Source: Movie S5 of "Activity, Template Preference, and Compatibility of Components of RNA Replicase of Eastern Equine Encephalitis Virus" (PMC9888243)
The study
The authors build plasmid systems in which alphavirus replicase proteins and a reporter-carrying template RNA are supplied separately in cultured human cells, and test which viruses' replicases can use which templates. They also test whether cells carrying such a template can serve as biosensors for virus infection.

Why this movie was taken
It belongs to the biosensor tests. HEK293T cells were transfected with HSPolI-FZsG-CHIKV, a plasmid giving a chikungunya virus (CHIKV) template RNA, and after overnight incubation infected with a different alphavirus, Sindbis virus (SINV), at MOI 10. The template encodes ZsGreen (green) under the subgenomic promoter, so green reports transcription of the template by a viral replicase. Left panel: ZsGreen fluorescence. Right panel: transmitted-light view, used to look for cytopathic effect. EVOS M7000 images every 30 min for 24 h; the printed clock runs from 0 to 24 h, apparently from infection. Scale bars 200 µm.

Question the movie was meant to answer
Does ZsGreen signal change in these cells after SINV infection, and does the look of the cell layer change over the same time?

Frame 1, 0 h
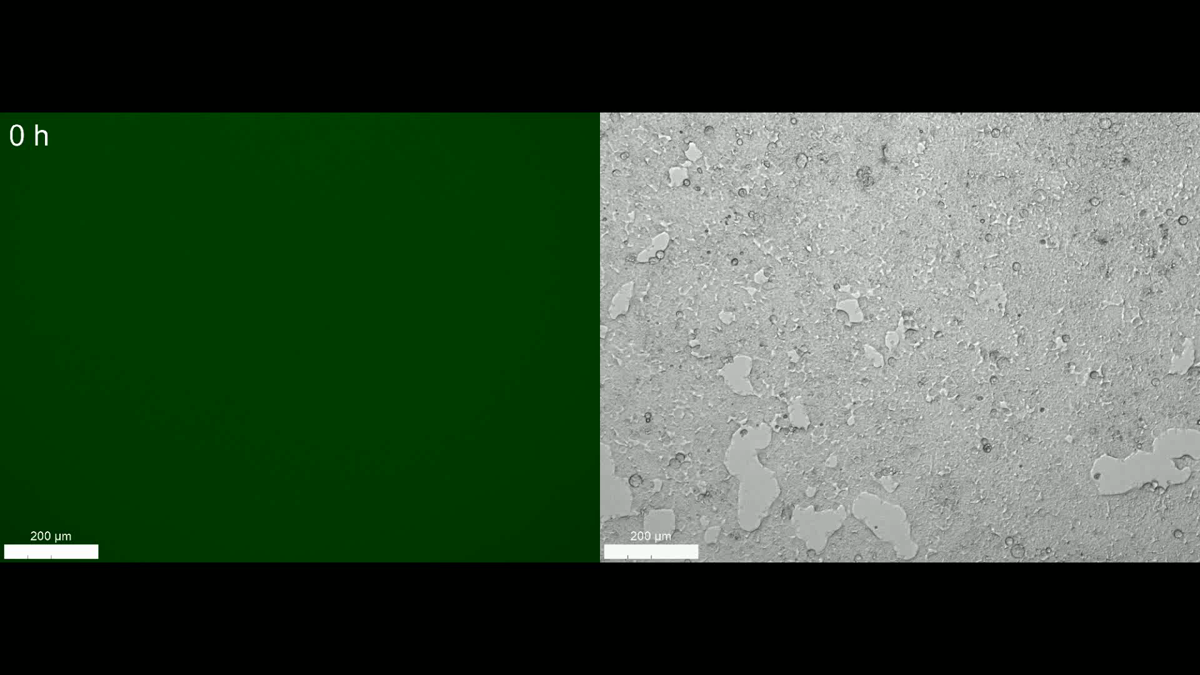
These HEK293T cells carry a reporter that should stay nearly silent until a viral replicase arrives. The human cell's RNA polymerase I, judging from the plasmid name, transcribes a chikungunya template RNA that does not supply its own replicase. Alphavirus replicase, built from nsP1-4 on remodelled host membranes, normally copies plus-strand RNA into a minus strand, then uses that strand to make new genomes and, from the internal subgenomic promoter, abundant shorter mRNA. In this template that mRNA encodes ZsGreen. Incoming Sindbis genomes are translated directly into Sindbis nsPs, so the experiment asks whether this replicase will recognise another alphavirus's RNA signals in trans and switch ZsGreen on. At MOI 10, nearly every cell should be infected in the first round, so responses could be fairly synchronous, limited to cells that took up plasmid.

At 0 h the reporter is essentially off: ZsGreen shows only a diffuse, even haze with no distinct bright cells, so no replicase-driven transcription is detectable. The cells form a nearly confluent, attached sheet, flattened against one another, with a few smooth-edged cell-free gaps. Scattered round cells are probably dividing, dead or loosely attached; they and the gaps predate any viral effect and set the baseline for judging cytopathic effect.

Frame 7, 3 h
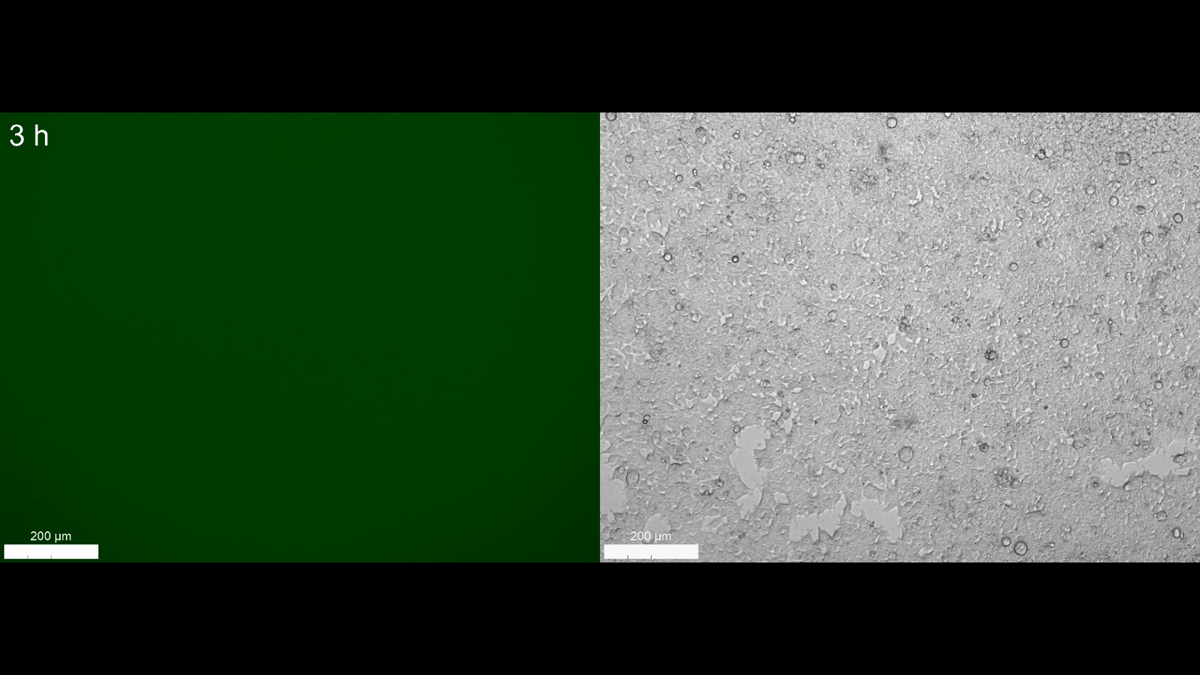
The cell sheet is still healthy enough to spread: HEK293T cells extend into the gaps, closing most of the small ones within about 1.5 h and narrowing the large ones, whose margins turn ragged by 3 h. That is too fast for cell division alone. Probably the cells retracted during handling for infection and are now re-flattening through actin-driven protrusion. This is the opposite of cytopathic effect. A few isolated cells give way to clusters of small round bodies from about 2 h, resembling apoptotic blebbing, but they are too sparse to attribute to Sindbis and could reflect transfection stress.

ZsGreen remains undetectable. In other alphavirus infections, these hours cover entry, nsP translation and early minus-strand synthesis; the template must then be copied, its subgenomic mRNA translated, and ZsGreen folded and matured. Silence at 3 h therefore cannot yet separate this lag from Sindbis replicase failing to use the chikungunya template.

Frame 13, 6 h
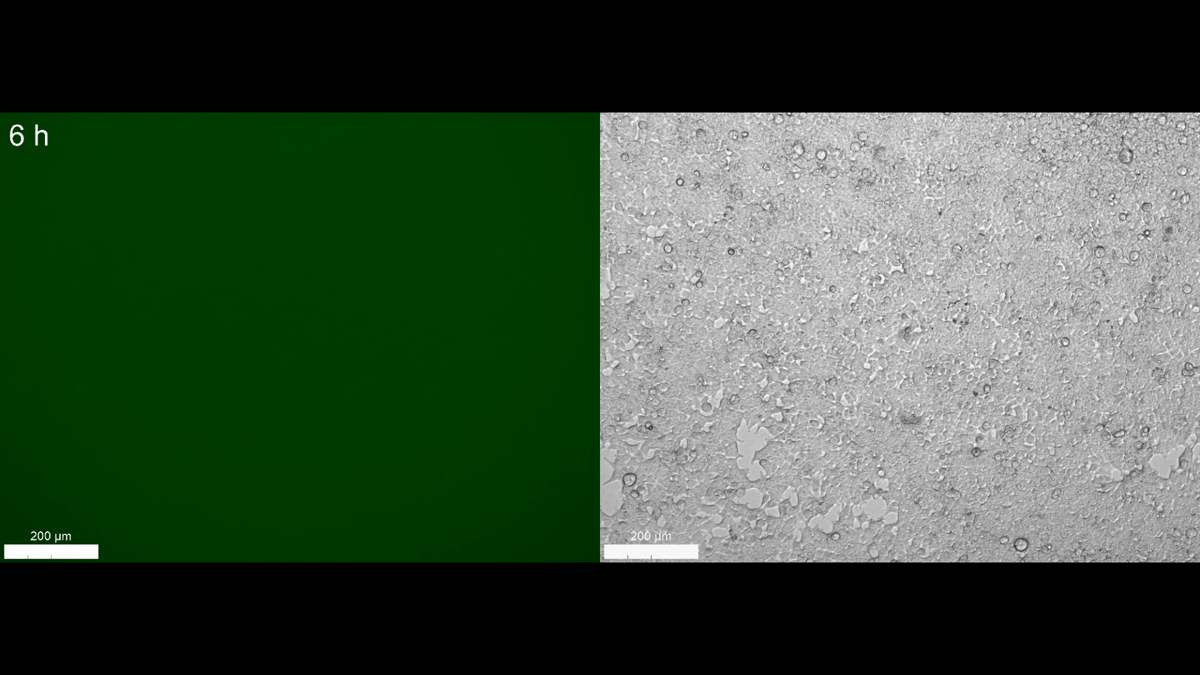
The HEK293T sheet is still closing its large gaps, even as small pockets begin to open inside it. Between 3 and 6 h total cell-free area falls by about 40%: neighbours bridge the narrow neck of the largest lower gap by 3.5 h, cutting it in two, and the gap on the right keeps shrinking. From about 4.5 h, small cell-free pockets open between neighbours that were tightly apposed at 3 h, and the edges of the large lower gaps change from ragged to smooth and scalloped. Local withdrawal beside net spreading looks like ordinary cell rearrangement. A first mild effect of Sindbis, whose nsP2 is known to shut off host transcription in vertebrate cells, cannot be excluded. Cells that break into small bodies remain scattered, so widespread death has not begun.

ZsGreen still does not rise above the haze in any distinct cell. In the study's companion movie of chikungunya virus infecting cells with the same reporter plasmid, only two to four cells in a field are lit by 6 h. Silence here therefore does not yet separate a normal lag from poor use of the chikungunya template.

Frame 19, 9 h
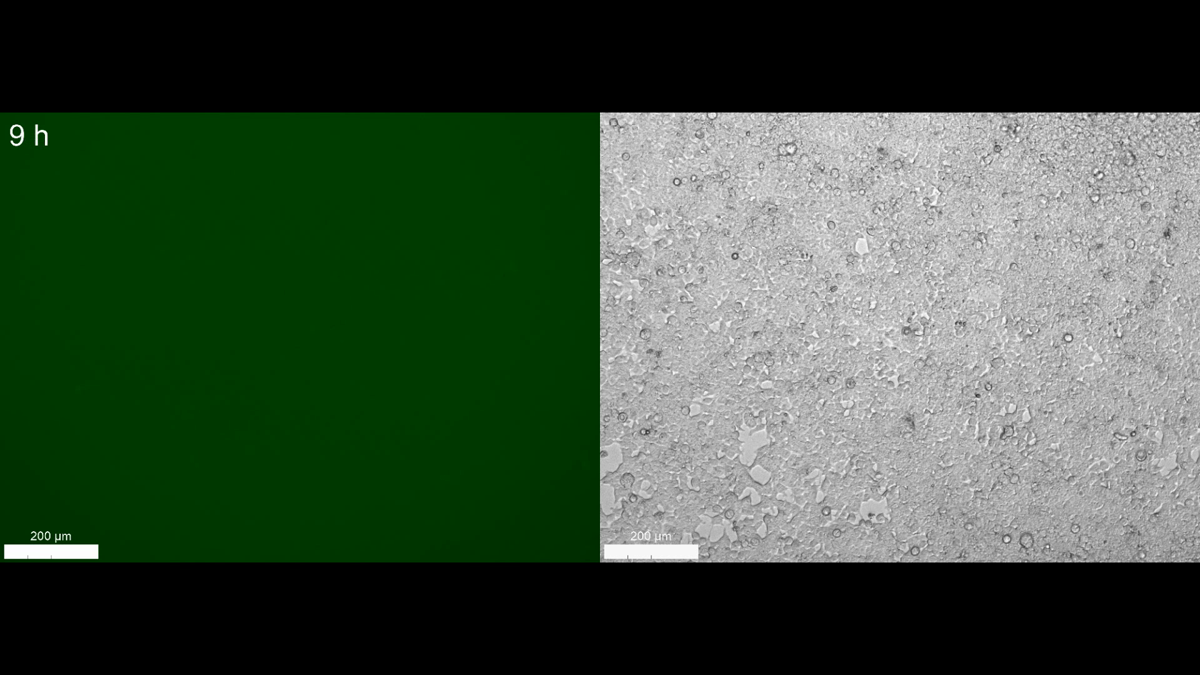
The HEK293T sheet stays attached and dynamic rather than progressing toward collapse. Cells nearly fill the gap on the right by 9 h, and neighbours bridge the largest lower gap again by 6.5 h, cutting off a second piece. Meanwhile a rounded pocket opens in the upper middle from about 7 h, and many smaller ones come and go. Total cell-free area still falls, so spreading outpaces retraction. Rounded and fragmenting cells remain scattered, though cell outlines sharpen toward the upper right, possibly early rounding.

ZsGreen is still undetectable, and this now begins to carry information: in the companion movie of chikungunya virus infecting cells with this plasmid, about ten cells in a field are lit by 9 h. In Sindbis infection, minus-strand synthesis normally stops around 4–6 h as nsP2 cleaves the P123 precursor. If that holds here, chikungunya templates not yet copied would have little chance of recruitment. Poor template use is the leading guess: in human cells with separately supplied components, Sindbis replicase copied the chikungunya template inefficiently and made no detectable subgenomic RNA from it (PMC7498090). Competition from Sindbis RNA or blocked ZsGreen translation could also keep cells dark.

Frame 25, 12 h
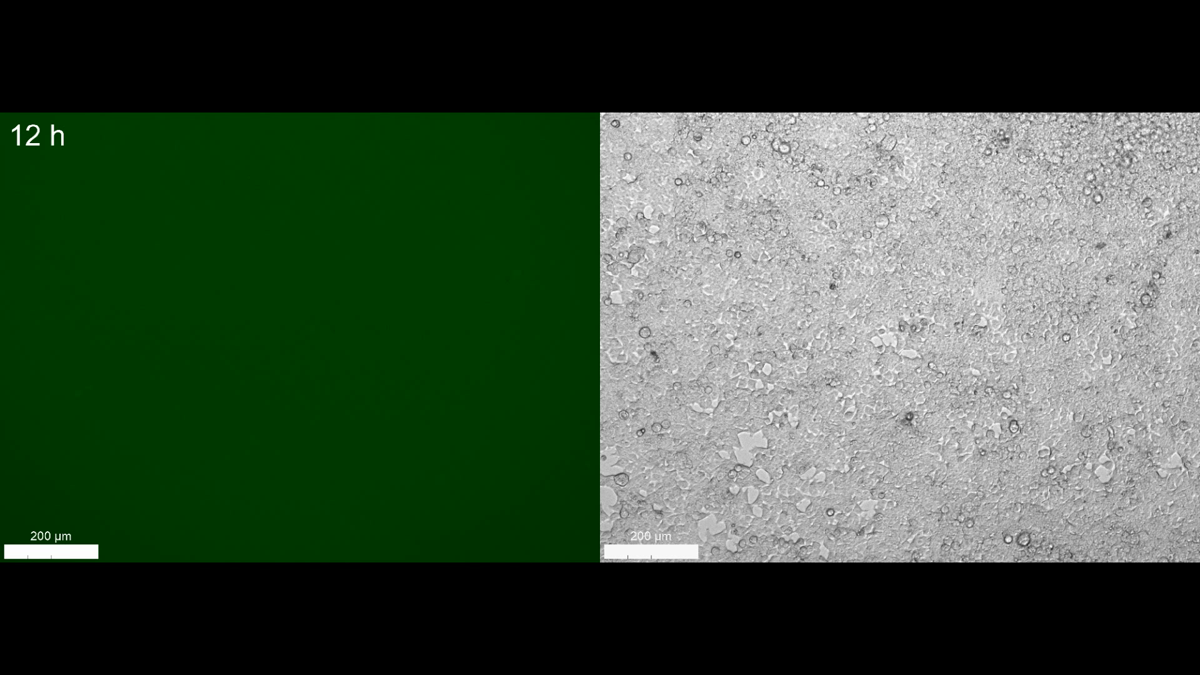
The HEK293T sheet is still attached and motile, and spreading and retraction are now nearly balanced, with spreading slightly ahead. Total cell-free area stays level or falls a little between 9 and 12 h: cells seal the upper-middle pocket by about 11 h and go on narrowing the old lower gaps. Against this, neighbours pull apart beside a group of fragmenting cells in the centre from 11 h, and other openings appear at lower right from about 10 h and at upper left by 12 h. Toward the upper right, more cells round up in clusters, strengthening the possible early rounding noted at 9 h. Persistent, clustered rounding fits early Sindbis cytopathic effect better than mitosis, which would normally resolve within an hour or so. Local crowding remains an alternative without an uninfected control.

No cell shows convincing ZsGreen, though one faint cell-sized spot near the right edge of the field stands just above the haze from about 10 h. The companion chikungunya virus infection has some 25 strongly lit cells in a field by 12 h, so a simple delay is now unlikely. Sindbis replicase probably uses the chikungunya template poorly, although host shutoff could also limit template supply or ZsGreen translation.

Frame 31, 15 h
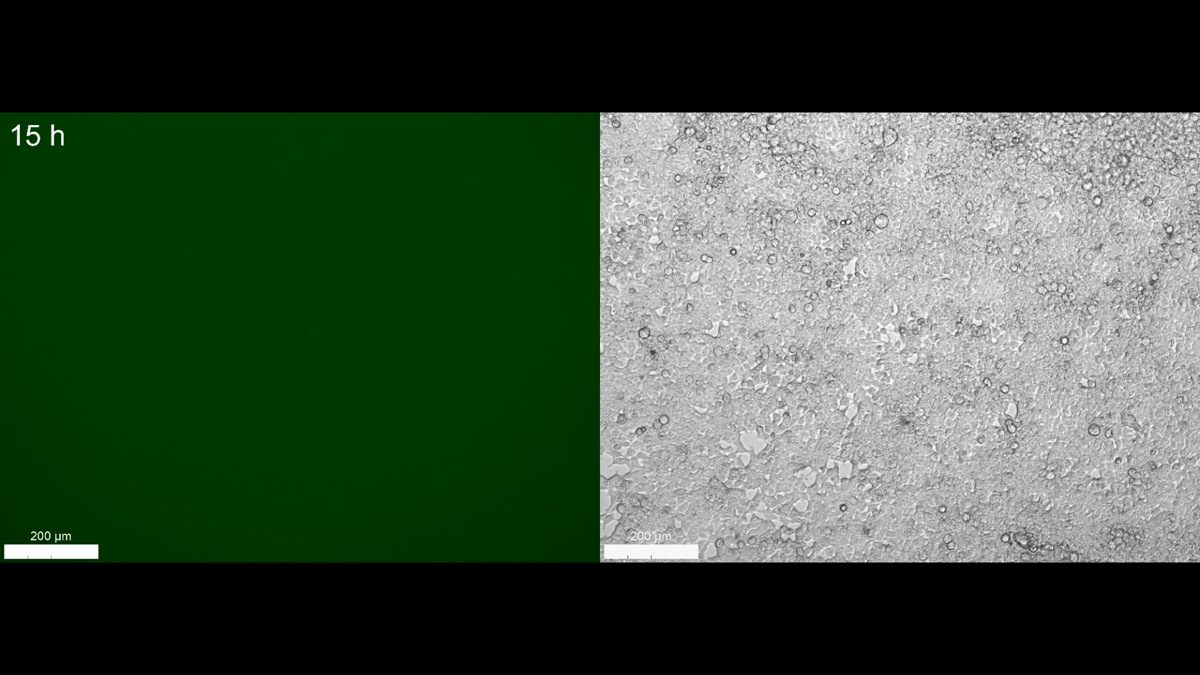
Rounding now spreads through the HEK293T sheet in patches, while most cells remain attached and motile. A group on the right, fairly flat at 12 h, turns into a cluster of refractile, separately outlined cells by 14.5-15 h. Similar clusters thicken along the upper margin and appear near the lower right edge. Neighbours rounding together and staying round fits Sindbis cytopathic effect, probably through host shutoff, weakened adhesion and early apoptosis. Crowding is a weaker explanation, because in the study's companion movie without virus, where cells receive this reporter and chikungunya replicase from plasmids, the sheet is still mostly flat at the same clock time.

Retraction is not general: cells close most of the lower-right openings by 15 h and narrow the large lower-left gap, so total cell-free area falls further. New gaps do open in the upper middle by about 14.5 h and among cells at upper left.

ZsGreen shows only the one faint, cell-sized spot, only slightly above the haze, while the companion chikungunya virus infection has about 40 bright cells in a field by now. If the rounding is viral, Sindbis is replicating without appreciably transcribing the chikungunya template, which strengthens poor cross-recognition. Low template supply or blocked ZsGreen translation remains possible.

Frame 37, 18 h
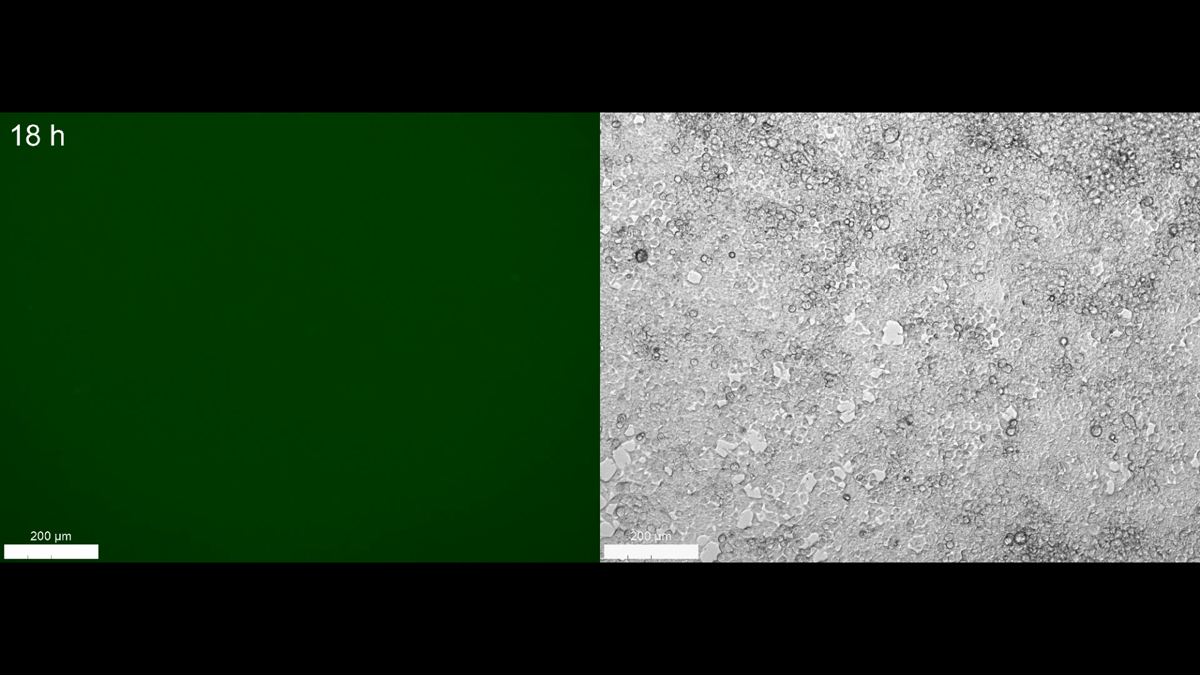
Rounding accelerates in the HEK293T sheet, as separate patches enlarge and begin to merge. Cells along the upper margin and the right side go from mostly flat to crowded, refractile and separately outlined, most clearly from about 17 h, and the lower-right cluster also grows. Few of these cells re-flatten, which makes Sindbis cytopathic effect more convincing than mitosis or crowding. The balance between spreading and retraction also reverses: cell-free area, which had shrunk since 0 h, reaches its lowest level around 15-16 h and then rises by 18 h. Beside the fragmenting cells in the centre, small pockets fuse by 16.5 h into one smooth-edged gap that stays open, probably as weakened adhesion lets cortical tension pull cells back.

Flat cells still lie between patches, and there is no mass detachment. That unevenness fits poorly with the synchronous response I expected at MOI 10; cells may differ in density, virus received or death timing, or a second round of infection may be contributing.

ZsGreen stays off across the population, but the one cell-sized spot slowly brightens, nearly doubling its small excess over the haze between 15 and 18 h. This could be trace expression in a single cell or autofluorescence of a dying one. Matched infection makes cells over twenty times brighter above background, so poor use of the chikungunya template remains the leading guess.

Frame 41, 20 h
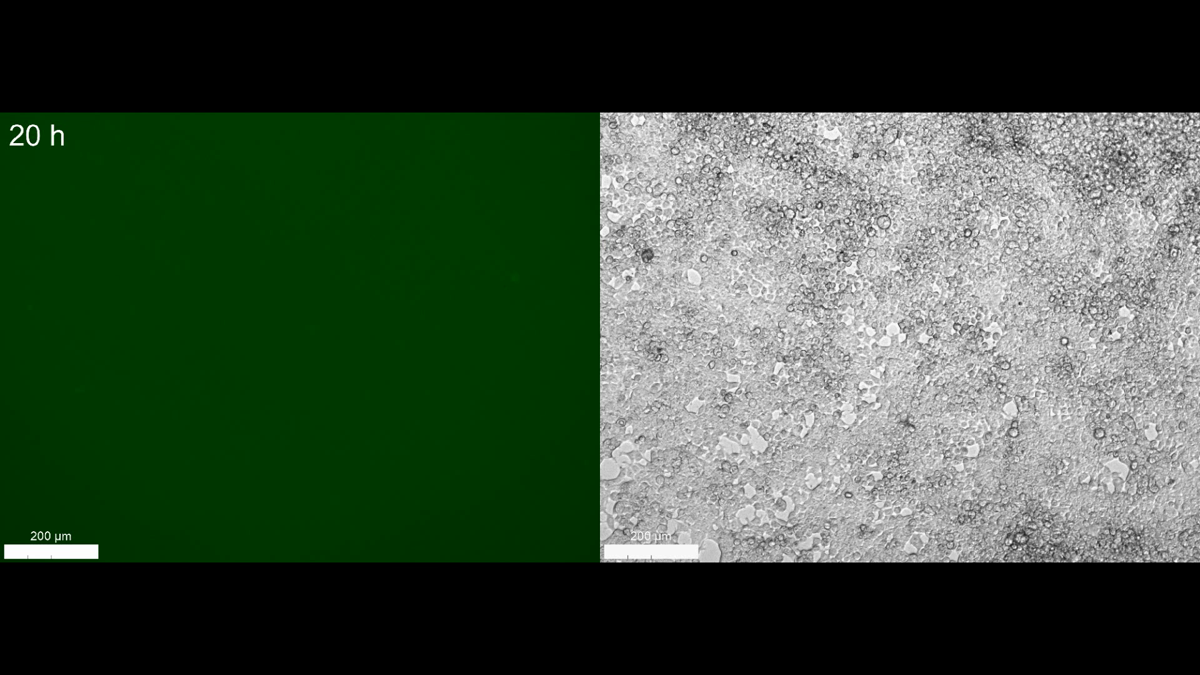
Rounding consolidates in the HEK293T sheet, as cells between the upper and right-hand patches also become refractile and separately outlined. The right-hand cluster spreads into flat neighbours gradually over the 2 h, and few of its cells visibly re-flatten. This steady, one-way change supports Sindbis cytopathic effect, probably through loss of short-lived host proteins, weakening adhesion and apoptosis, though rounding alone cannot identify the death pathway.

Adhesion is failing locally rather than everywhere. Cells pull apart at the lower right, where a gap widens by 19 h and persists, and small openings multiply at upper left and in the centre. Yet cells move into the central gap from about 19 h and break it into smaller pockets, so it was less stable than I suggested at 18 h. Most cells remain attached.

ZsGreen still shows no convincing rise; one barely visible speck stays put without brightening. As damage spreads while the reporter stays silent, poor use of the chikungunya template by Sindbis replicase remains the leading guess.

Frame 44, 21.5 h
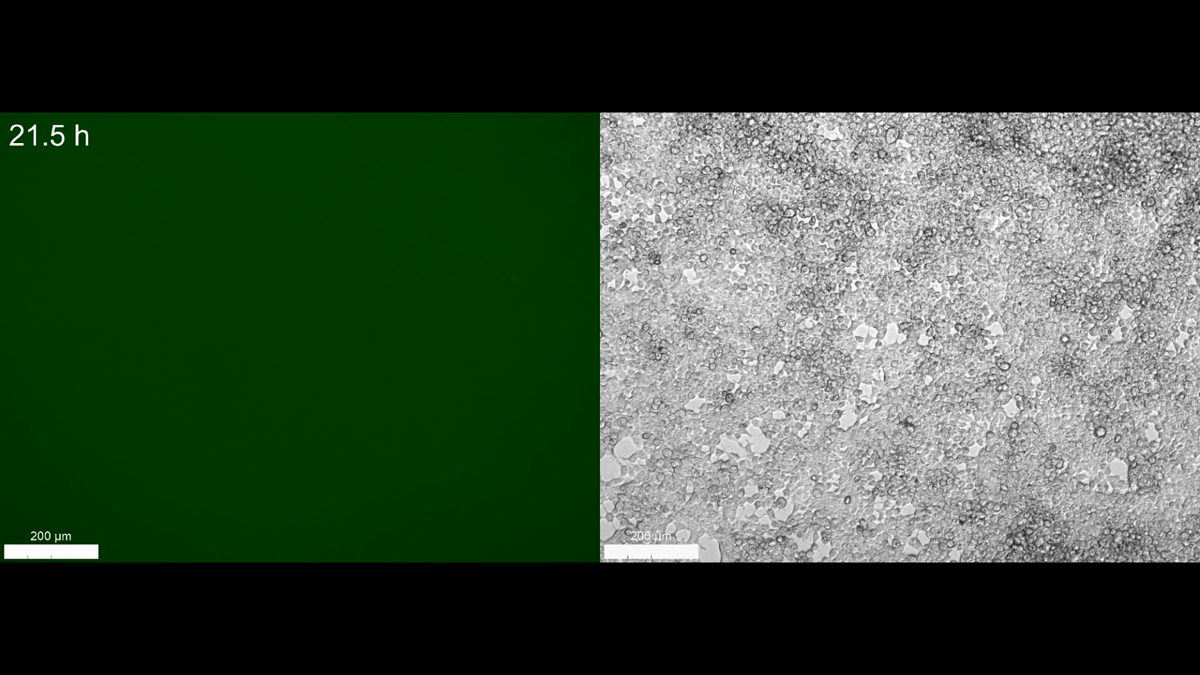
The HEK293T sheet continues its slow, one-way shift towards rounding, without a sudden wave of death. On the right, the main cluster thickens, and more of the flatter cells between it and the upper patch become separately outlined. A smaller group just below it also becomes more refractile. This gradual recruitment fits Sindbis cytopathic effect in cells reaching failure at different times.

Cells also separate locally: pockets in the centre enlarge again by 21.5 h, partly reversing the infilling seen at 20 h, and more openings appear at upper left. Several gaps have concave, angular margins, suggesting that cells contract while remaining anchored at a few points. Most cells stay attached, so adhesion is weakened rather than lost.

ZsGreen is unchanged, with the one faint speck no brighter. That leaves poor use of the chikungunya template by Sindbis replicase as the leading guess, but adds no new test of it.

